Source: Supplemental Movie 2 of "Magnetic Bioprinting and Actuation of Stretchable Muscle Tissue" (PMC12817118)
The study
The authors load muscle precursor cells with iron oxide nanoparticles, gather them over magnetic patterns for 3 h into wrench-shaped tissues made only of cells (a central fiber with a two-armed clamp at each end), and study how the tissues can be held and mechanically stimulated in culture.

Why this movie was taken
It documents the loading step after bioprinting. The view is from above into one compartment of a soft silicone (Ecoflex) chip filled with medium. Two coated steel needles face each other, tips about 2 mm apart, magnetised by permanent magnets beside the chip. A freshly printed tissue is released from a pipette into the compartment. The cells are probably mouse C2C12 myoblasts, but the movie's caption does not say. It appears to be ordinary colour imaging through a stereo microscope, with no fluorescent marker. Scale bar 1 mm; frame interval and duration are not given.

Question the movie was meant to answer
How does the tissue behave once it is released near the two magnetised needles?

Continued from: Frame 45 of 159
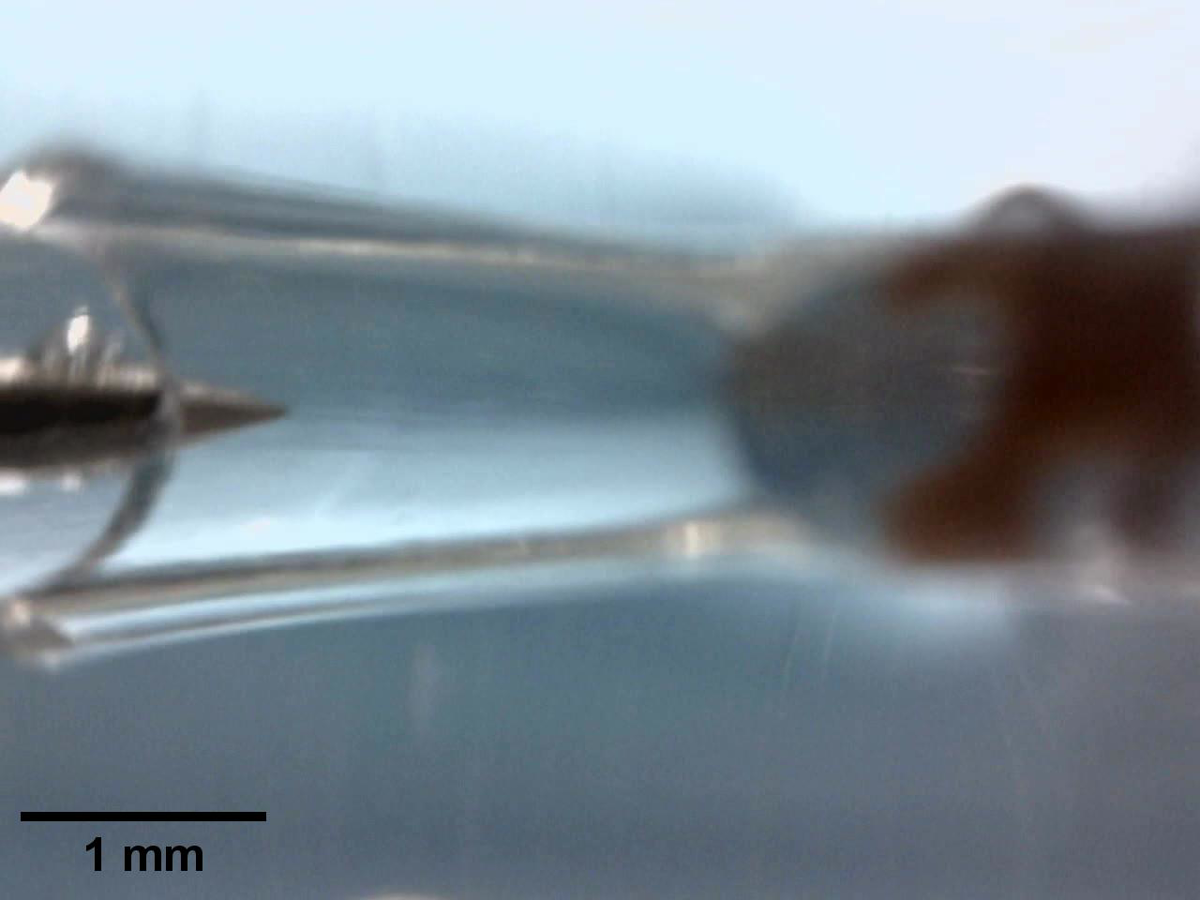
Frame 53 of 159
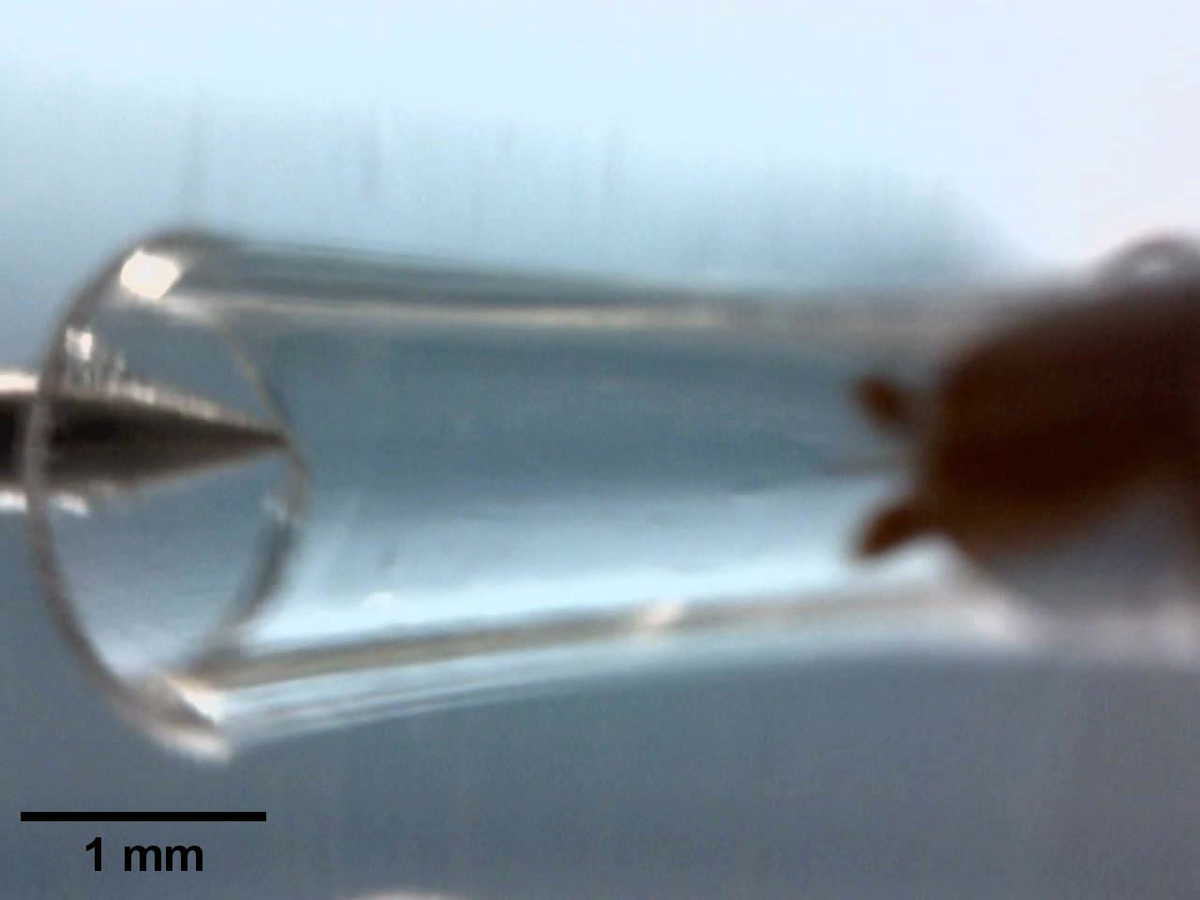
The clamp keeps advancing down the bore, with both arms leading and still joined to a common base, so the young cell-cell contacts are tolerating transport. The cells gain about 0.6 mm on the pipette, mostly in the first half of the interval, then creep. Because the pipette is drawn back meanwhile, the arms remain about 2.3 mm from the exposed needle, whose tip is still bare.

The arms now project past the curved boundary, where they look about half as far apart as before, while the cell mass just behind looks abruptly wider. This is probably the refractive edge between differently immersed parts of the pipette, so my suggestion that it was the liquid front, and the preference for settling or magnetic pull built on it, now look weak; outflow remains plausible.

A faint streak between the arms may be the opposite needle's tip, roughly 2 mm from the exposed one. If so, its gradient could be acting on the cells' iron through the wall, but the slowing alone does not show capture.

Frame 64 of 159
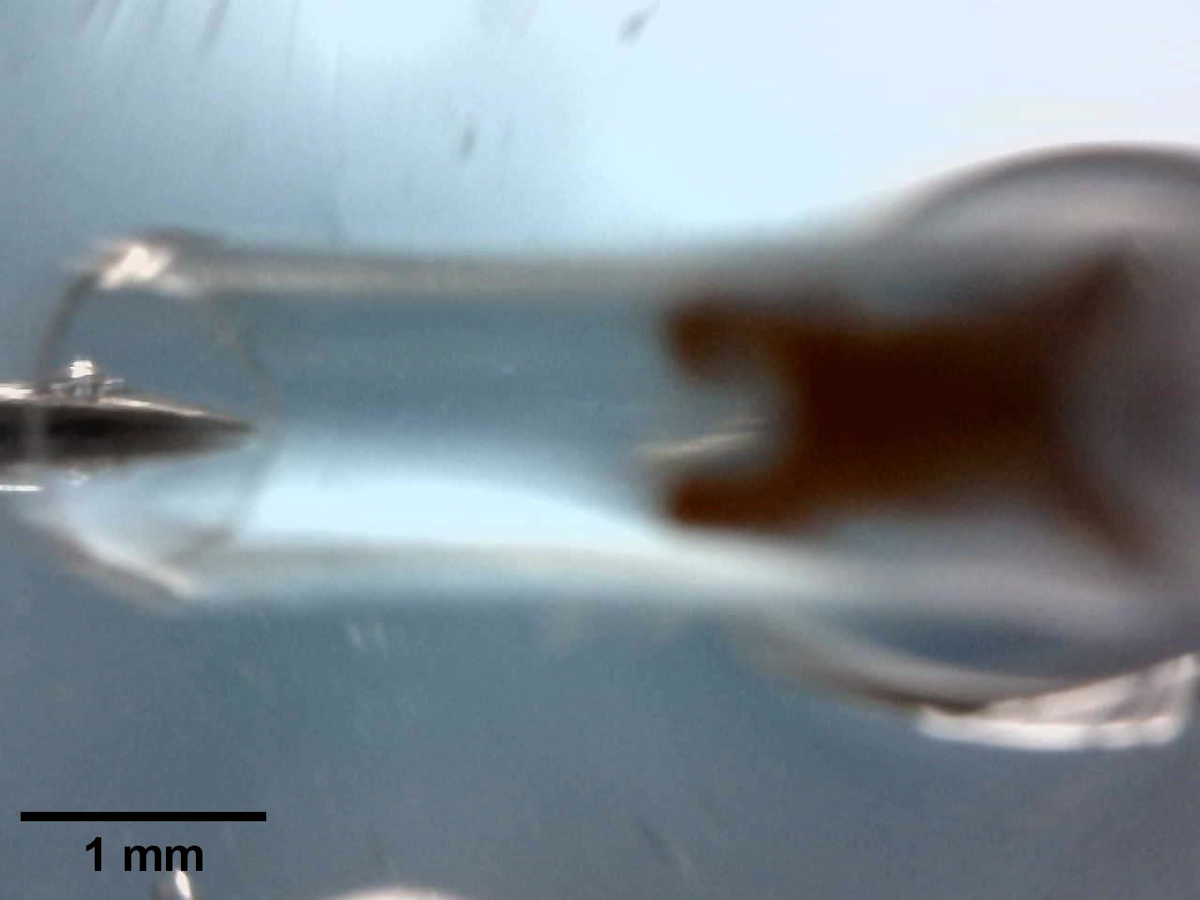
The front clamp now lies over the opposite needle, with an arm on either side of its tip, but the tissue is probably still in the bore, so this is placement rather than proven capture. The streak I suspected in frame 53 proves to be that needle, about 1.9 mm from the exposed tip. The cells advance roughly 0.5 mm while the pipette mouth barely moves, then stall with the arms just behind the tip.

Magnetic attraction of the cells' iron could cause this stall. However, the arms also follow small pipette movements, and the clamp base hides the shaft beneath it, so tissue resting above the needle, held by the wall or by paused outflow, fits equally well.

Both arms remain attached, so cell-cell adhesion still holds. The final jump and apparent widening coincide with blur and a smaller apparent needle gap, so they are probably mostly refraction. The two diverging rear extensions may be the second clamp, or a distorted edge of the body.

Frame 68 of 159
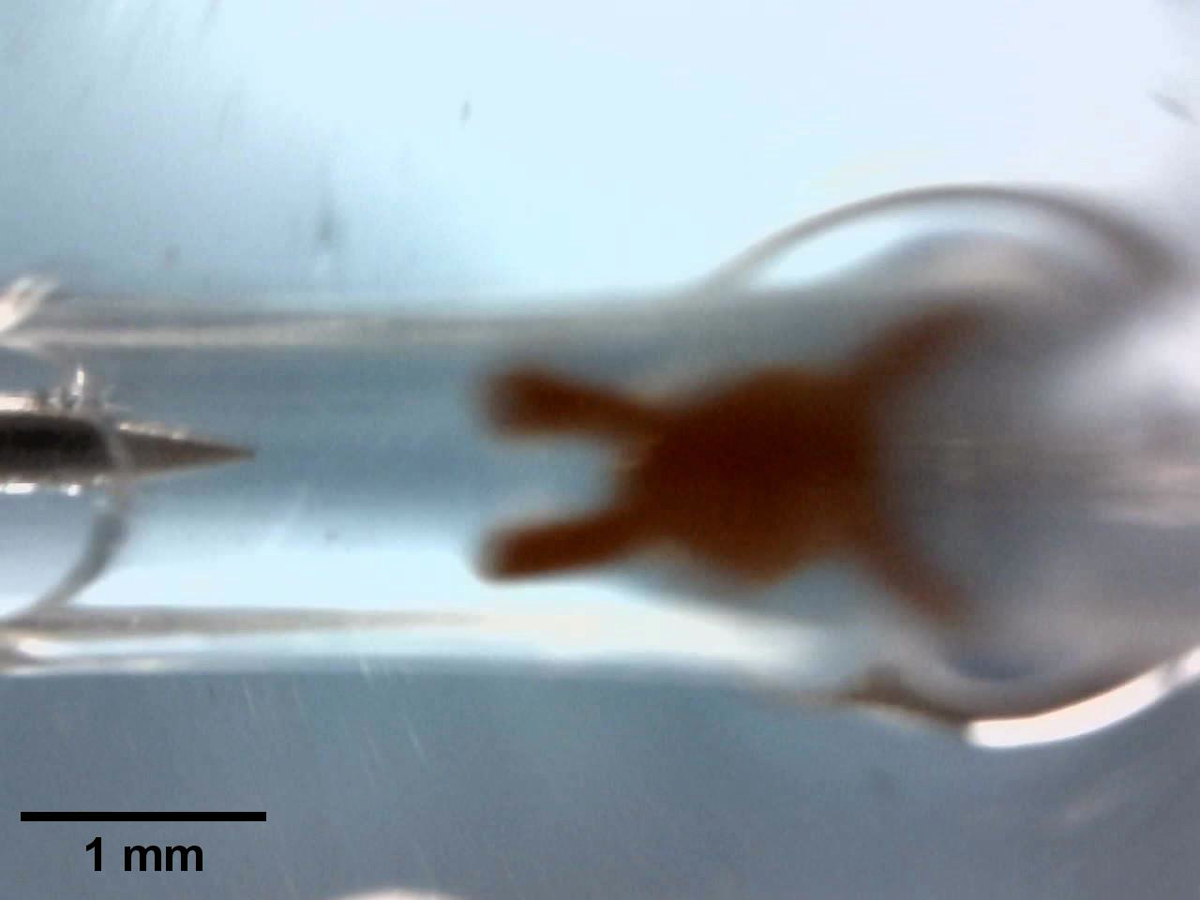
The tissue is being carried toward the exposed needle while still in the pipette, not held by the opposite one. Its front arms have passed the opposite tip and now lie about 0.9 mm from the exposed tip, compared with about 1.7 mm before. Most of that advance matches the mouth, which slides over the exposed needle by roughly 0.6 mm, leaving little gain of the cells' own. The stall I discussed at frame 64 was therefore probably not capture: any pull on the cells' iron did not hold them there.

The rear extensions now stand out as two strap-like arms, with the opposite shaft faintly visible between them, so they are probably the second clamp. Each clamp would then open toward its own needle, the placement needed for seating.

In the last step the front arms splay and look longer and the body rounder. Soft, weakly cohesive tissue could relax like this, but the pipette shifts simultaneously, so refraction probably contributes. No arm detaches, and the exposed tip remains bare.

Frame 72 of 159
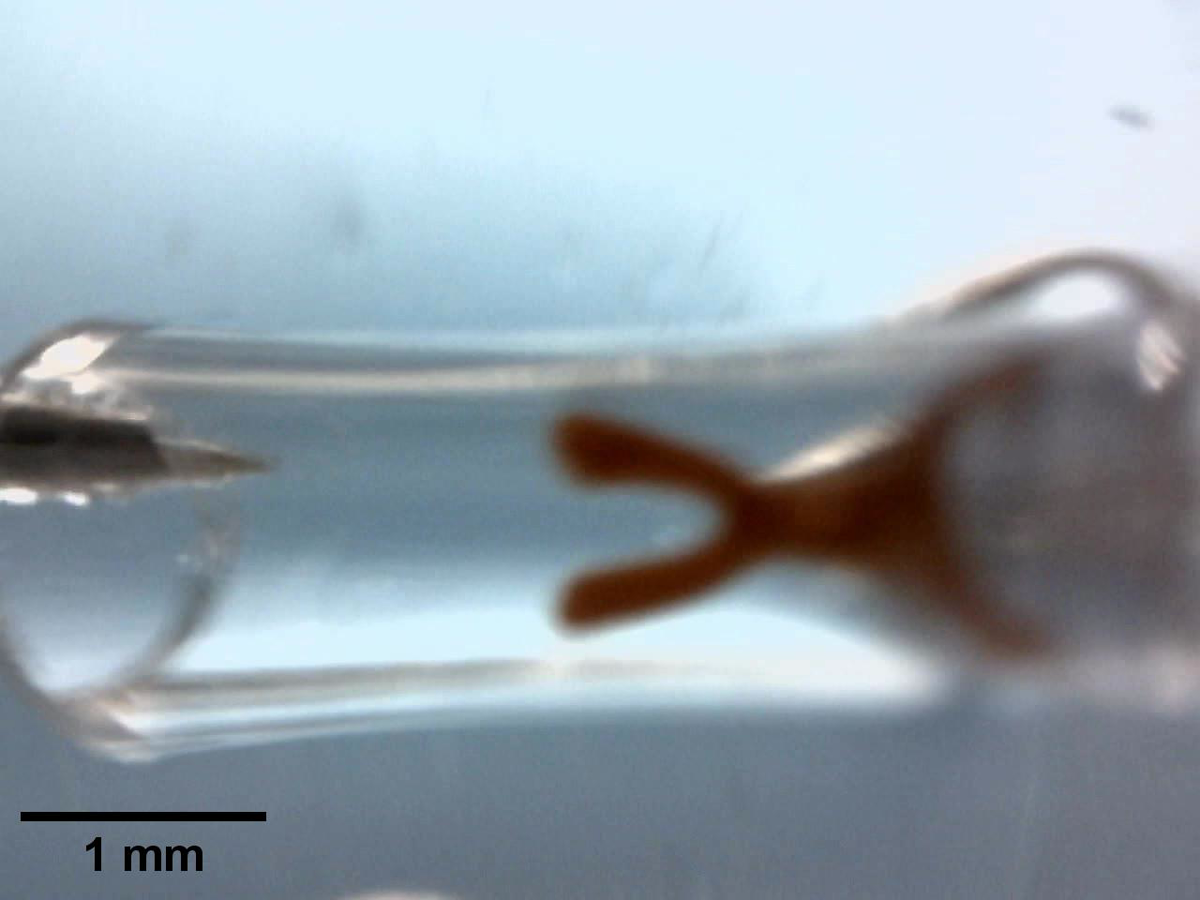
The tissue retreats from the exposed needle because the pipette is drawn back with it still inside, so magnetic capture has not begun. The arms go from about 0.9 to 1.2 mm from that tip, while the mouth withdraws roughly 0.4 mm. The tissue therefore gains at most about 0.1 mm on the bore, too little to separate outflow or magnetic pull from refraction.

The rounded body gives way within two or three frames to a waist about 0.3 mm wide, probably the central fiber, joining the front clamp to a rear that still spreads into two arms. The opposite needle's shiny, tapering tip reappears along one side of this waist, so part of the broad, sloping outline behind it is probably metal overlapping the cells rather than tissue. The waist does not follow that needle or close on it, so overlap in view is not capture.

Active contraction or stretching is unlikely: the tissue stays about 2 mm long, the arm spacing holds, and the change follows the shifting liquid edge. The roundness I partly ascribed to relaxation at frame 68 was therefore probably mostly optical, though a roll about the long axis could contribute. The continuous outline suggests that cell-cell adhesion has preserved the wrench shape through transport.

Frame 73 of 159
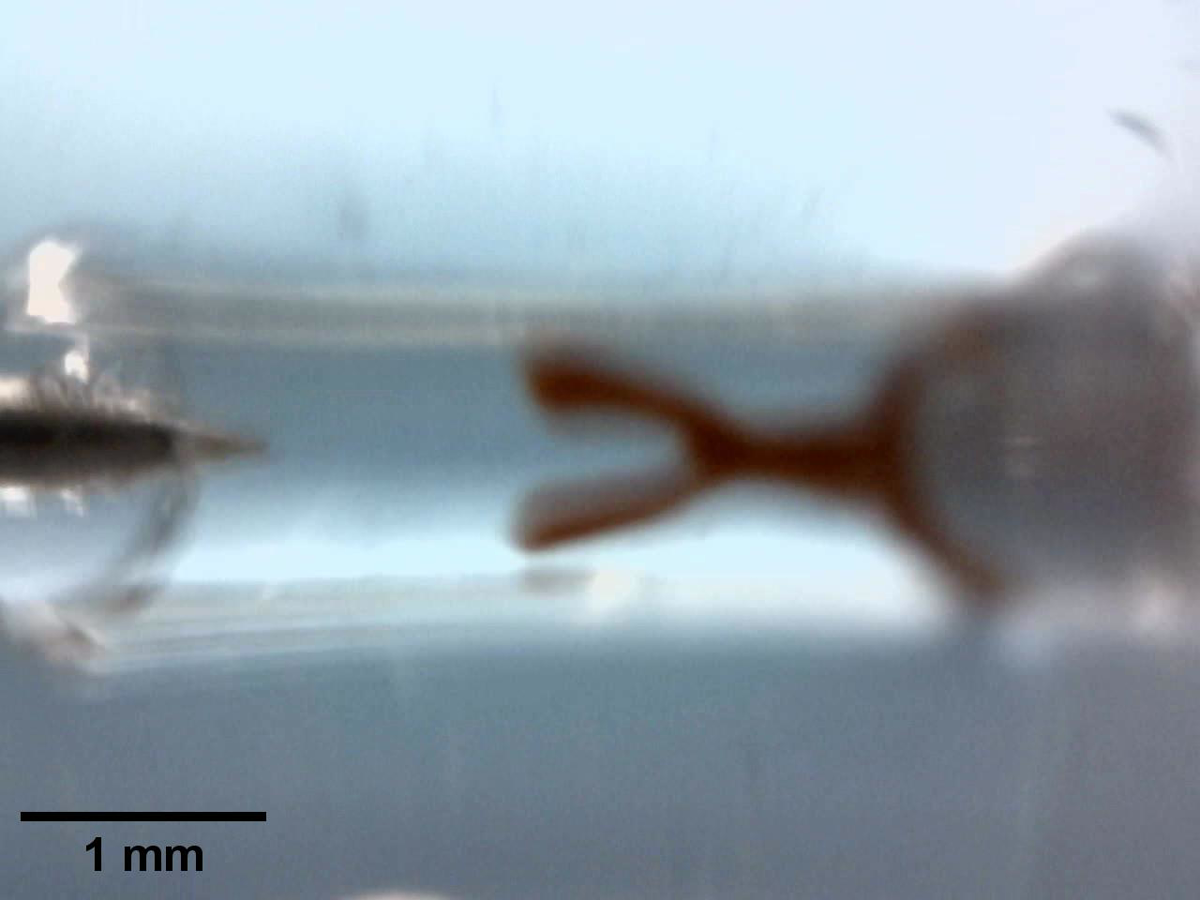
The tissue is again carried toward the exposed needle inside the pipette, still without visible capture. The arms close from about 1.2 to 1.0–1.1 mm from that tip, but the mouth advances by a similar 0.2 mm and both walls shift sideways with the cells. There is no independent motion to credit to magnetic pull on their iron, and the tip stays bare.

The central fiber now stands out as a straight strand about 0.25–0.3 mm wide and 0.7 mm long, joining the front clamp to a rear that divides into two arms. This strengthens the wrench reading. The broad, sloping body beside the waist disappears in a single frame together with the opposite needle's bright edge, while both clamps move together. That body was therefore probably the needle overlapping the tissue, now hidden behind the fiber or by the shifted liquid edge, rather than cells rearranging.

One front arm looks half faded, but its full width remains as a paler ghost, which suggests blur from movement rather than cell loss. The continuous outline is consistent with intact cell-cell adhesion.

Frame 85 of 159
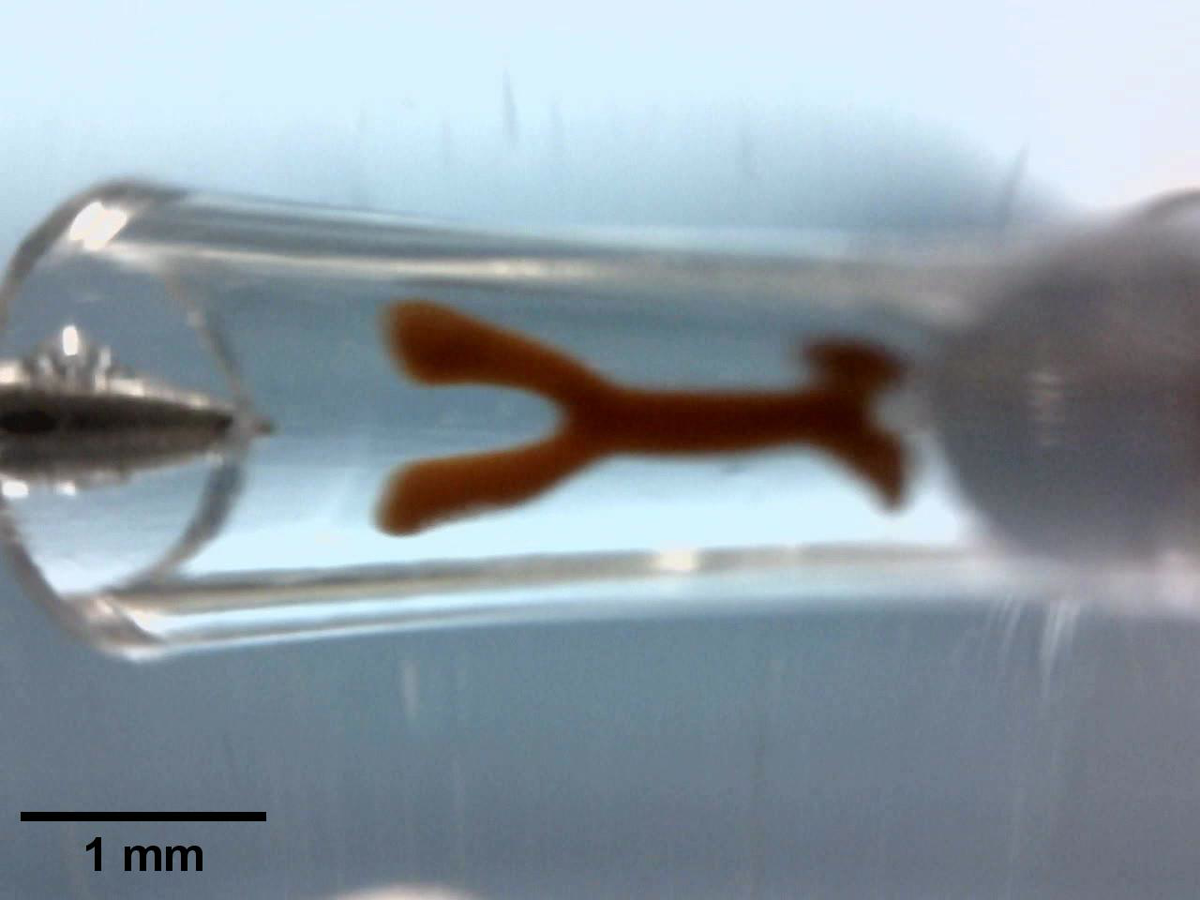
The tissue now moves toward the exposed needle on its own, the first clear motion not explained by the pipette. The front arms close from about 1.05 to 0.45 mm from the tip while the bore is drawn back roughly 0.25 mm, and most of the gain comes at the end, after a near-stationary start. Acceleration into a steepening gradient is what magnetic pull on the cells' iron would produce, but a pulse of outflow could look the same. The arms have not touched the tip, so capture is still unproven.

The front arms keep their spacing and the fiber stays straight, so cell-cell adhesion tolerates the move without visible stretching or tearing. As the rear leaves the liquid edge, the fiber proves about 1 mm long and the second clamp compact, with short blurred arms that may be folded, tilted or still partly hidden. The 0.7 mm fiber and wide rear spread I described at frame 73 were therefore distorted by that edge.

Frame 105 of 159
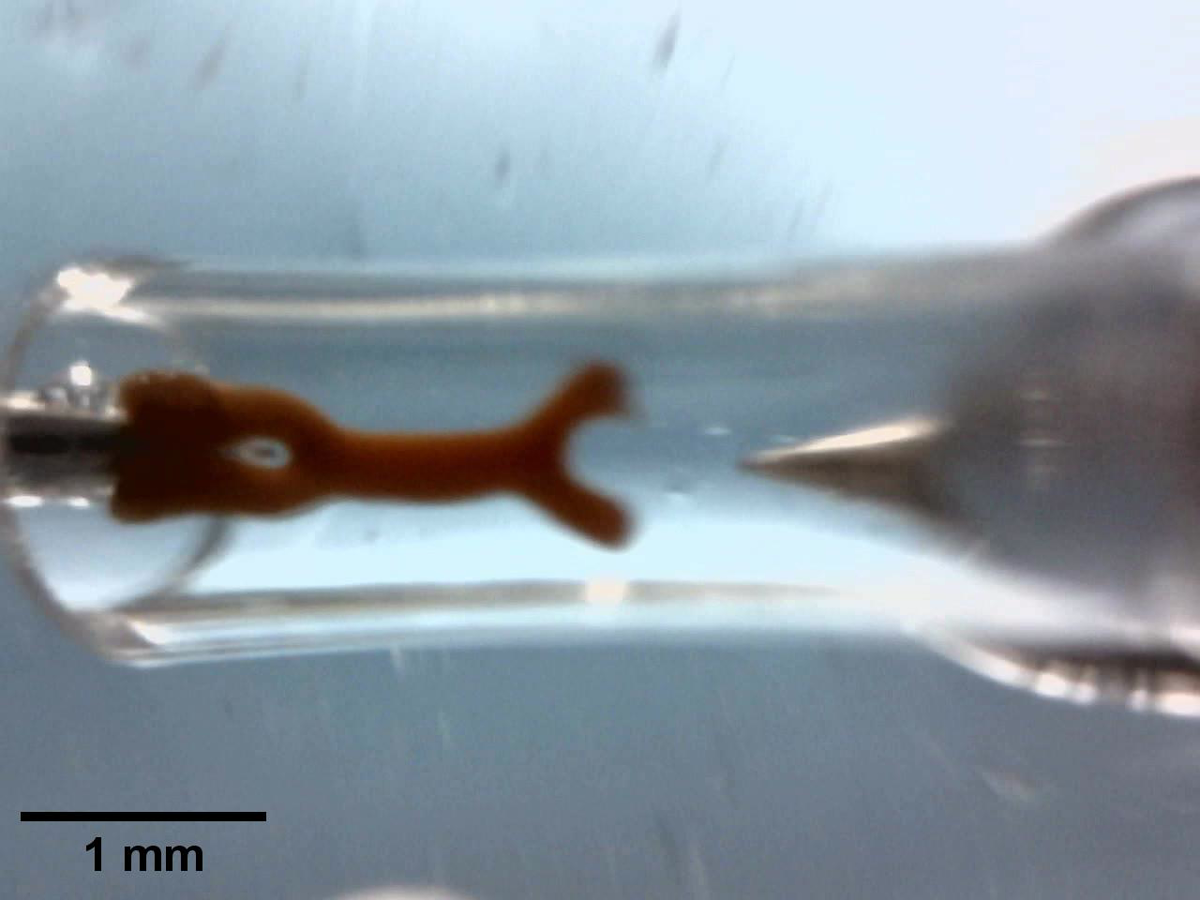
The front clamp is now captured: its arms pass the exposed tip, one on each side, then fold inward around the shaft. The approach is uneven: the arms reach the tip, linger within about 0.1 mm of it for several frames, then slide roughly 0.3 mm along the shaft in two. They close over about four frames, narrowing the clamp from roughly 0.95 to 0.7 mm. The closure starts while the pipette is drawn back by nearly 0.2 mm, yet the clamp stays with the needle. Outflow could carry the tissue forward, but it would not readily draw both arms sideways onto the needle or hold them against this retreat, so magnetic pull on the cells' iron is now the best explanation. The pipette's return probably helps the slide that follows. Myoblast contraction is unlikely, since only the clamp touching the needle closes.

The clamp then moves about 0.2 mm deeper, largely as the mouth advances too, and keeps its place when the mouth draws back again. The tip shows in the shrinking gap near its base; contact with the needle probably limits further travel. The soft cell mass conforms to the shaft without visible tearing, and the fiber is not obviously stretched.

The rear clamp remains free, open toward the opposite tip about 0.45 mm away. Its arms are distinct and spread, so their folded look at frame 85 was mostly distortion by the liquid edge.

